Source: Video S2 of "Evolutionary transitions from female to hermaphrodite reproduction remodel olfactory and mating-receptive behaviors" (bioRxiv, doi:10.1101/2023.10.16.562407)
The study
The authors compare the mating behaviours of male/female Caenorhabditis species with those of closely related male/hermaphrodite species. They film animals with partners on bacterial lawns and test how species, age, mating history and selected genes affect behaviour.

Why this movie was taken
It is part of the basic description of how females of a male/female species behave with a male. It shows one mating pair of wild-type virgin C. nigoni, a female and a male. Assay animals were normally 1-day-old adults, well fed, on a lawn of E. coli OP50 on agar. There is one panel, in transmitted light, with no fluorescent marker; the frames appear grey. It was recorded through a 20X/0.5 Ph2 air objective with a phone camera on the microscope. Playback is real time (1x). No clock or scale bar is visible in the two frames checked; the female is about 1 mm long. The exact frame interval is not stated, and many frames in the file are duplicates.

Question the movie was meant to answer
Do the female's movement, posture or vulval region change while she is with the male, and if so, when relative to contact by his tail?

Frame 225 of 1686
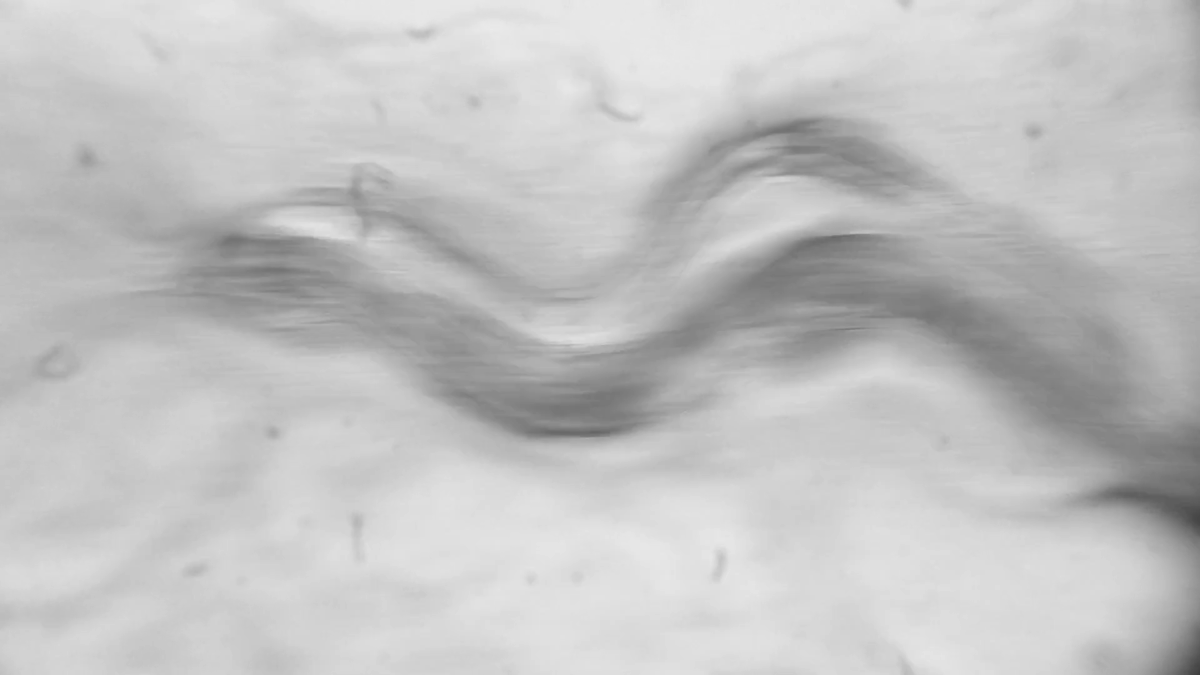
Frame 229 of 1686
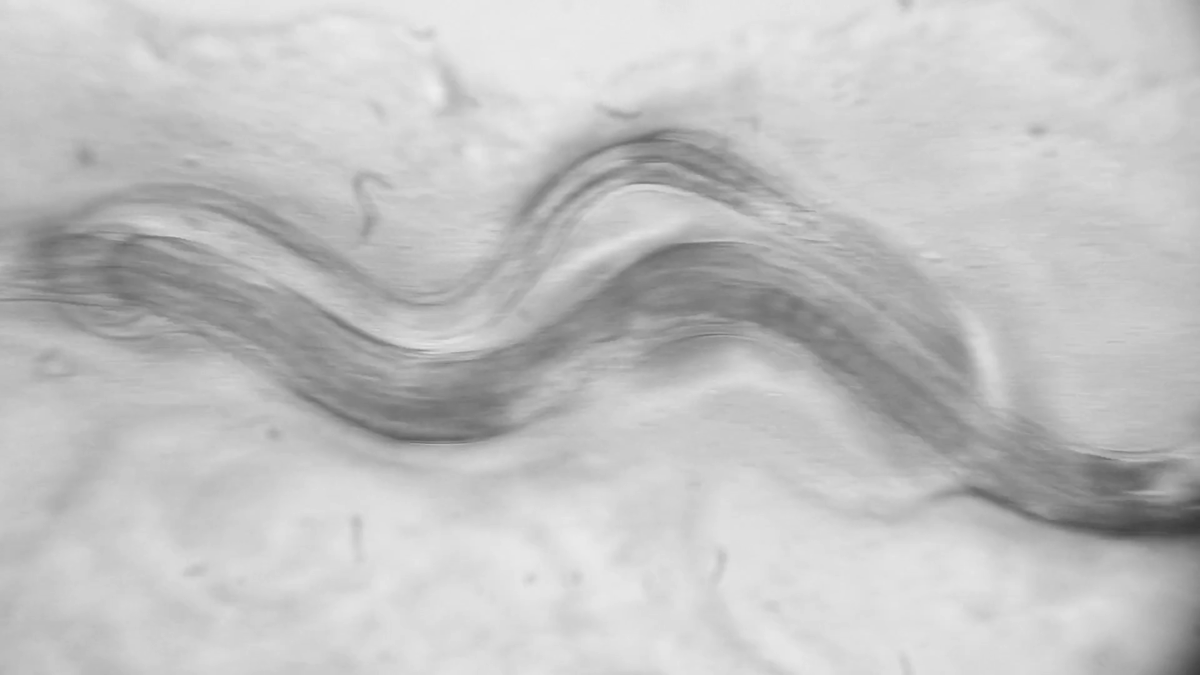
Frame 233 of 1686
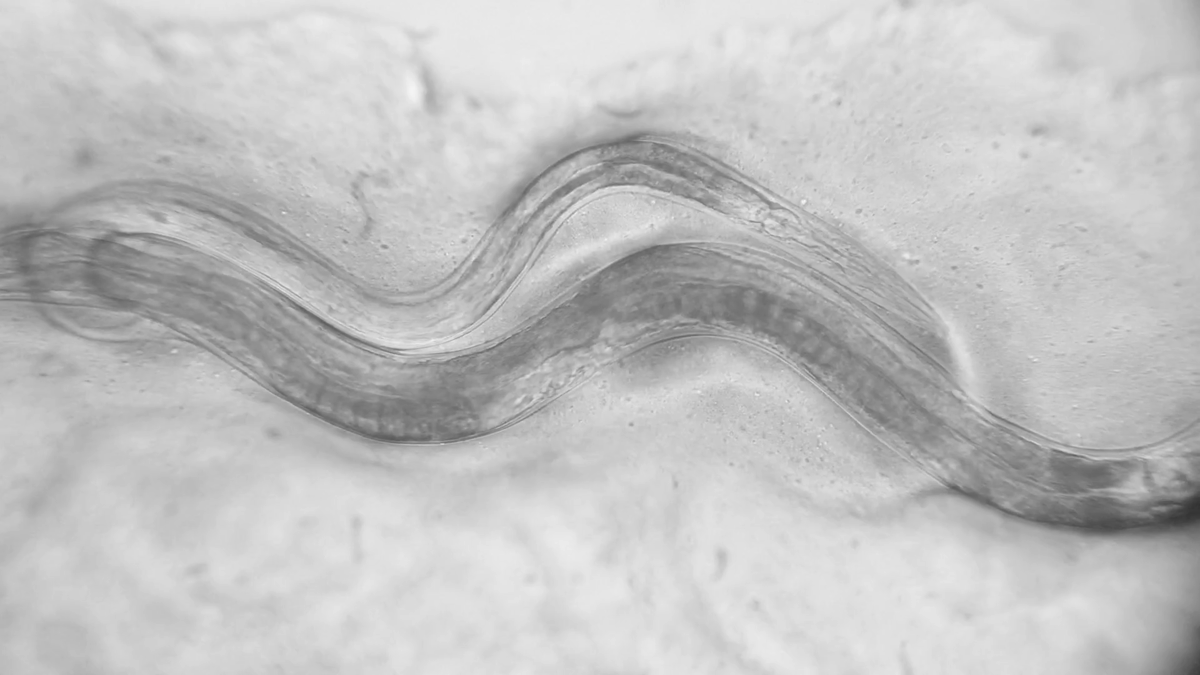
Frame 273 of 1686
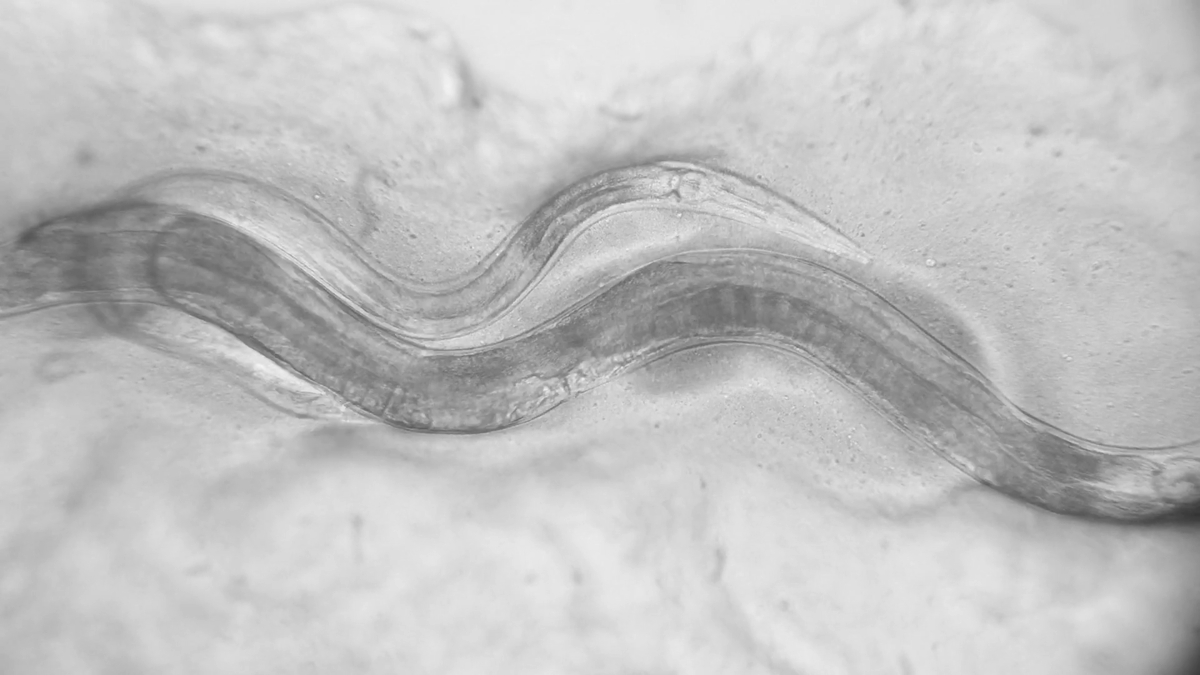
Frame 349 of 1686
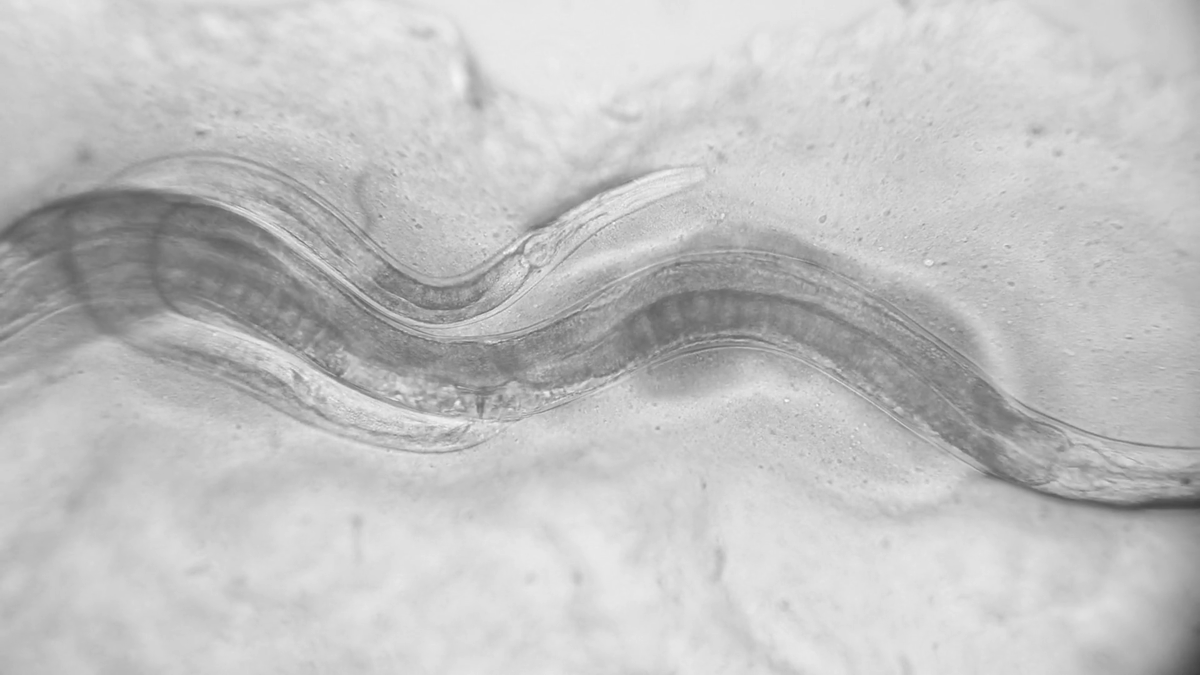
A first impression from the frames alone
Vulva opens briefly as the male's tail arrives, then its outer edge closes while the tail is still there. The notes record a full-depth, closed slit at contact (349). It is drawn inward with a cuticle notch and fan-like bands at about 352-400, and the cuticle outline is closed again by about 424 although the tail stays in place. A short response to a lasting stimulus looks like a triggered muscle event rather than simple continuous prodding. It would mean the female actively gates entry. Contraction of vulval muscles is inferred; spicules are not resolved, so mechanical deformation by the male remains possible.

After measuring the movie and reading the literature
Worm's vulva parts as male enters; lasting closure uncertain
In one virgin female nematode the edges of the vulva parted for about one second as a male prodded and his spicules went in, as the authors already show; its outline then looked closed again, but material later filling her uterus suggests he was still inside.

The tests that would show that the female's own muscles act, or that they relax, cannot be made from these films. What can be checked is what the vulva looks like, in one mating of one pair of Caenorhabditis nigoni.

Before the male's tail arrives the vulva is a dark slit, sometimes with a small pale break in the cuticle at its mouth. His tail covers it at about frame 349-360. The lips part at 385-388, later than the first reader placed it, and stay apart to about 412. A path traced along the cuticle bends inward 9.7-12.7 pixels in 9 of 9 frames of that interval, against at most 8 pixels in 8 of 8 pre-insertion control frames. The female's tissue kept its sharpness, so refocusing did not make the opening.

From 415 to 448 the bend is 4 pixels or less in 8 of 8 sampled frames, and by eye the lips meet at 424-430. Lasting closure is not established. The bend reaches 7.0 pixels at 652, some tracing settings never see the closure, and the continuity of the line at 601-700 is as low as during opening.

The opening is the authors' own result. Figure 1C shows it from this movie, with vulval muscles, pull direction and spicules marked. Table 1 counts opening in 16/16 virgin females, 5/18 mated females and none of 31, 17 and 10 hermaphrodites of three species with their own males. The introduction already contrasts this with hermaphrodites that hold the vulva shut. That females gate entry is therefore not new.

The remaining question is what the returning outline means. The reader saw a brief response to a lasting stimulus. But prodding became insertion in that second. From about frame 775 a pale granular mass spreads from the vulva into the uterus; five of five patches registered to the vulva brighten, the nearest first. The delay, about 13 seconds at an inferred 30 frames per second, matches the interval from insertion to sperm movement in C. elegans. I infer that the male was still inside. No spicule is visible at closure, so withdrawal and re-entry remain possible.

In Video S6, the one other film that resolves the vulva, rods enter at about 131-161 and stay, and a similar mass grows from about 581. Opening with entry thus appears in 2 of 2 resolvable films, re-closure in 1 of 2. Videos S1 and S3 cannot tell. A shift of focal plane may explain the re-closure. Lip gap and spicule position measured in the colour originals of several pairs would decide.

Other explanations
(a) Passive deformation by spicules and tail alone, about 20%. For: streaks from the tail coincide with parting. Against: the posterior lip moves away from the tail; Table 1 counts. Untested here.
(b) A self-limited triggered muscle event that ends although the stimulus lasts (first reader), about 10%. For: about 1 s, 1 of 1 event here. Against: prodding turns into insertion in that second, so the stimulus is not constant; uterine mass later; 0 of 1 in S6; continuity falls again by 601-700.
(c) Focus or rotation. Opening: under 5% (Fig 1C). Re-closure: about 25%, since the tail blurs, the tracked vulva drifts from x=368 to 393, and a resting vulva also shows a pale break that comes and goes with position (253-277 against 301-322).
(d) Spicules withdrawn at about 420 and re-inserted before about 775, about 10%. Not excluded.

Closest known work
Nearest: the source preprint 10.1101/2023.10.16.562407 (opened in passages; published in Curr Biol 2024 according to the reference list). Same event and same interpretation of opening. Left as new: only the return of the outline after about 1 s, in 1 event.
C. remanei study, its ref 10 (not opened; known only through): rhythmic vulval contractions during sperm transfer, so transient openings are expected.
PMC4103683 (opened in passages): C. elegans prodding of a tightly closed slit, insertion, sperm movement about 14 s later; same order, but male-centred and in hermaphrodites.
PMC12843523 (opened in passages): sperm-dependent avoidance of males; no vulval dynamics in those passages.
PMC5295609, PMC10837012, PMC3499252: seen in search only.

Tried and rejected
Colour tracking of spicules: decode is pure grey. Straight-line ridge gap: line angle flipped. Cuticle path with one setting: step-like; repeated with 9 settings and 8 pre-insertion control frames, which supports the opening but shows a non-flat baseline and no proof of lasting closure. Fixed-position uterine grey could be drift; repeated with patches registered to the vulva, and the rise remained in 5 of 5. S1 and S3 as controls: vulva unresolved. Eight literature searches found no openly licensed account of the vulva closing around spicules; weak evidence of absence.

